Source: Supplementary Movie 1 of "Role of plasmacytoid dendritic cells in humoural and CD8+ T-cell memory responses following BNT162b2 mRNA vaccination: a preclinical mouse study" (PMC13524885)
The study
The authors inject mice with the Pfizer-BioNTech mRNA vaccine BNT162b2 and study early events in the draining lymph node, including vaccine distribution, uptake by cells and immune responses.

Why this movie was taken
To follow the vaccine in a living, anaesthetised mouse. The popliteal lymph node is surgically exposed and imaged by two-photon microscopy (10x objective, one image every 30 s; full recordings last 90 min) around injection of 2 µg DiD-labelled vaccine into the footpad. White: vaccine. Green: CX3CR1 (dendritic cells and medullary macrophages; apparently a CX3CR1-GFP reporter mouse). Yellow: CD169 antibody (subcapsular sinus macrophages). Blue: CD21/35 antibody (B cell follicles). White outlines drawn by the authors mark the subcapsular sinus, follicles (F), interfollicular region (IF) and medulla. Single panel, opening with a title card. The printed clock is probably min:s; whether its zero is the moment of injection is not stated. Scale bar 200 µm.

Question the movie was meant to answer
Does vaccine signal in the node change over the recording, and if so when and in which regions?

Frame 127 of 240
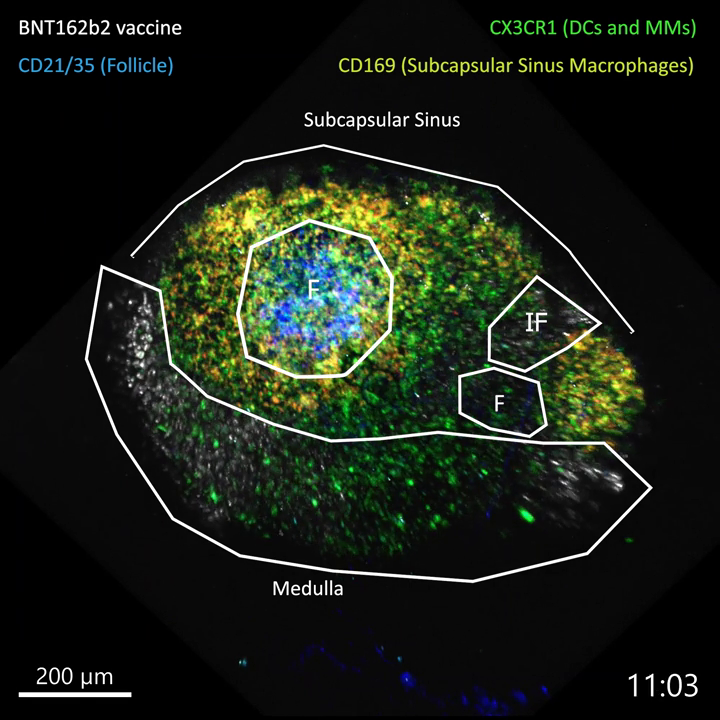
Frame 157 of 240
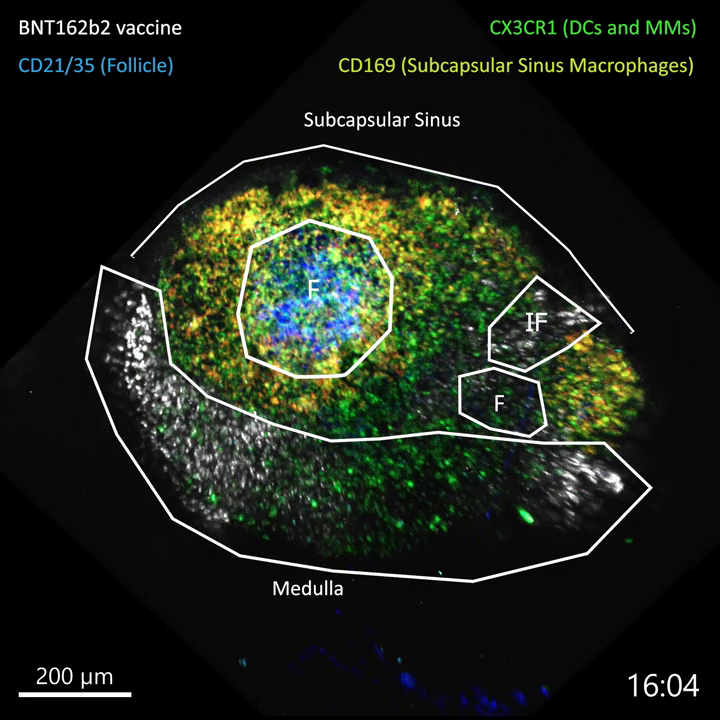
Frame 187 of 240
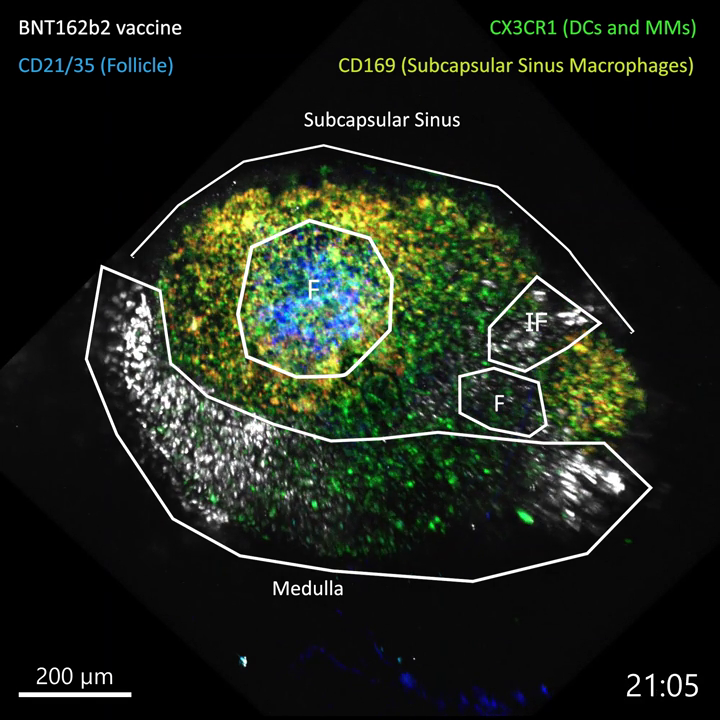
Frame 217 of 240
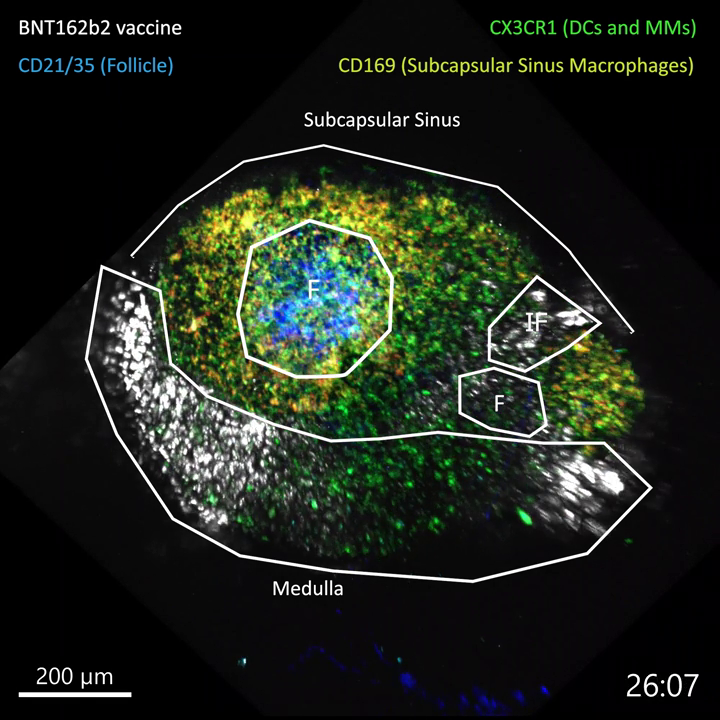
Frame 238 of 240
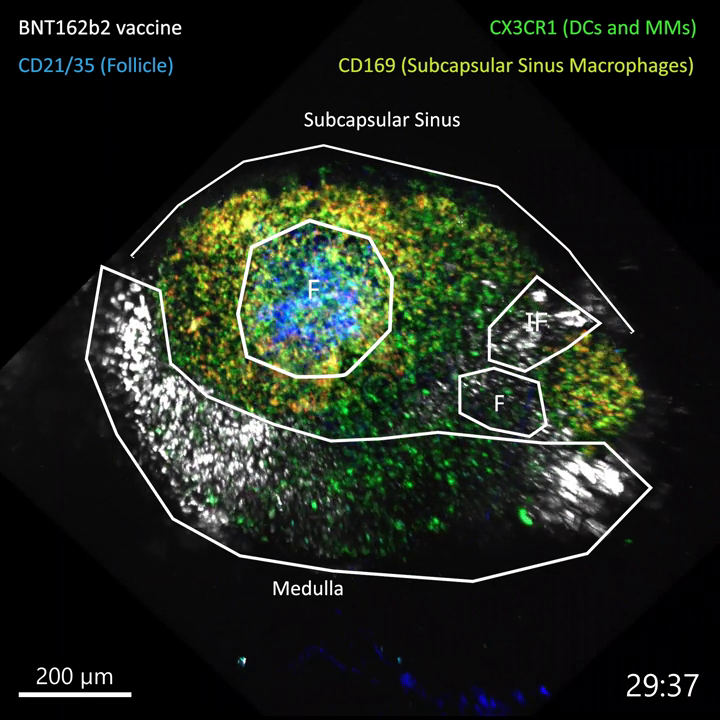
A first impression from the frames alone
The main vaccine-holding cells are mostly not clearly CX3CR1+. Seen: from about 11:03, stationary cell-sized bodies brighten in place. By the notes' comparison, they match the CX3CR1 pattern recorded before vaccine arrival no better than chance. One CX3CR1+ cell loads while a close neighbour stays clear. Background: CX3CR1 is used here to mark dendritic cells and medullary macrophages, so the expected main holders would be CX3CR1+. Inference: the dominant early depot may be a CX3CR1-low population, such as CD169+F4/80+ medullary macrophages with low reporter or medullary-sinus lymphatic endothelium. An endothelial depot would matter because these cells are long-lived and could archive or translate the mRNA. Resolution at 10x is limited, and early absence of reporter could be a depth effect.

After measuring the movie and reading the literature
Early vaccine spots do not follow CX3CR1 reporter
In one mouse lymph node, most of the spots where labelled mRNA vaccine builds up in the left medulla during the first half hour (186 of 223 at about 16 min) are not on bright CX3CR1-reporter cells, which is about what chance gives; which cells hold the vaccine was not tested.

What could not be tested comes first: cell identity. The movie is a rendered 10x colour image of one node, without depth, separate channels or markers for sinus macrophages other than CD169, or for endothelium. The CD169 colour that could be checked does not mark the vaccine spots, which counts against a simple macrophage reading.

What is seen: vaccine dye collects in a band along the outer medulla. I compared dye peaks with the CX3CR1 pattern recorded before most vaccine arrived. In the left-middle medulla, 33 of 143 peaks at frame 159 lie on bright reporter cells, against 24% of nearby points; at frame 129, 24 of 124 against 21%; at frame 237, 34 of 130 against 22%. Reporter cells found in the same way land on the map in 30 of 40 cases. Adding 10% or 20% true reporter cells raises the AUC to 0.53 or 0.56; the late measurements give 0.50-0.51. So about 0-10% of late spots are bright reporter cells beyond chance, with upper limits of 8-22% depending on setting. Reporter cells gain no more dye than neighbours. Chance overlap means no association, not that every holder is negative.

Several results limit the claim. At first arrival, overlap is above chance: 52 of 207 against 17% at frame 105. A stricter threshold leaves a small late excess (23 of 143 against 12%). In the upper-left group only 2 of 64 spots lie on bright reporter, but 13 of 64 against 11% at a dim threshold, so weak reporter or depth may hide there. Centre and right tip lean towards overlap, with few spots. Dye spots average about 6 um, smaller than reporter cells at about 11 um, so whether each spot is a cell is unproven.

The nearest known result, PMC9251010, found a dextran tracer in the same border band, held mainly by CD169+F4/80+ sinus macrophages, with endothelium below 0.5%. A CX3CR1-low sinus macrophage is the likeliest reading by analogy (about 55%); dim or hidden reporter follows (27%). The endothelial depot has no support here (about 6-7%).

The source text reports medullary and interfollicular accumulation, with leukocytes as main contributors from 3 h, and gates medullary macrophages without CX3CR1. The passages read make no per-cell comparison with CX3CR1. I read the supplement text but the figure images were not supplied, so a panel could show it. What remains new is one node in which vaccine spots are nearly independent of bright CX3CR1 after about 11 min: an ordinary extension of a known filter.

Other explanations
1. Holders express CX3CR1 dimly, or GFP is hidden by depth or display clipping. For: upper-left edge has almost no GFP or CD169 colour before arrival yet many DiD spots later; dim-threshold excess there, 13/64 vs 11%; early overlap 25% vs 17%. Against: in the left-middle medulla bright reporter cells sit among DiD spots, and at >5 and >10 the late overlap is still near chance (frame 159: 98/143 vs 69%; 73/143 vs 48%). Depth cannot be tested. About 27%.
2. Medullary-sinus lymphatic endothelium. For: would lack GFP and CD169; endothelial subsets, Marco included, hold antigen in PMC8116055. Against: <0.5% of dextran uptake, and clodronate removed uptake while MARCO+ endothelium survived; source flow makes leukocytes the main contributors, but from 3 h. No direct test here. About 7%.
3. pDCs, B or T cells, vaccine+ by flow at later times. For: spots are small, ~6 um. Against: fixed pattern in a border band by 11-30 min. About 7%.
4. Registration, clipping or bleed artefact. Against: pre-arrival map, local registration, +-2 px scan, working positive and spike-in controls. About 4%.

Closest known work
Nearest: PMC9251010 (opened). Same: s.c. tracer, popliteal node included, same border band; names CD169+F4/80+ sinus macrophages as the filter, endothelium <0.5%. Differs: FITC-dextran, no mRNA-LNP, no CX3CR1. Left as new: only that BNT162b2 DiD peaks in one node are nearly independent of bright CX3CR1-GFP from about 11 min.
PMC4574315 (opened): live imaging of gp120 in SIGN-R1+ CD169mid F4/80low sinus and cortical-medullary macrophages; F4/80, not CX3CR1.
PMC13565275 (opened): CX3CR1 measured on cord, sinus and subcapsular macrophages; doubles on cord macrophages in mutants; wild-type values per subset not readable.
PMC8116055 (opened): antigen in endothelial subsets; DNA-tagged protein, days to weeks.
PMC11897755 (opened): DiD-LNP in popliteal monocytes, DCs, subcapsular macrophages at 12 h.
PMC13111494 (opened): live LNP imaging; no match for macrophage, medulla, CX3CR1 or LYVE.
PMC6881817 (opened): same lab; recalls influenza vaccine retained by subcapsular and medullary macrophages.
PMC8784161 (opened): no CX3CR1.

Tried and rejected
A check correlations (r up to 0.78) came from residual drawn outlines; after masking, central r was -0.09 to -0.02, with small off-centre peaks up to 0.12. Late offset of (-1,2) px corrected with the green channel.
Earlier positive signs not discarded: frames 105-114 remain above chance over the whole left medulla, and centre and tip have AUC 0.59-0.65; centre has few spots (30 at frame 105, 4-7 later) and little DiD, the tip coarse elongated bodies.
Before most vaccine, the white channel is already slightly higher at future DiD spots (AUC 0.55 at frame ~65, 0.58-0.63 at 69-84), and raw red gave 0.63: early arrival, autofluorescence or bleed, not separated.
First report's wording 'lack detectable reporter', 'cell-sized' and 'exactly as often' withdrawn.

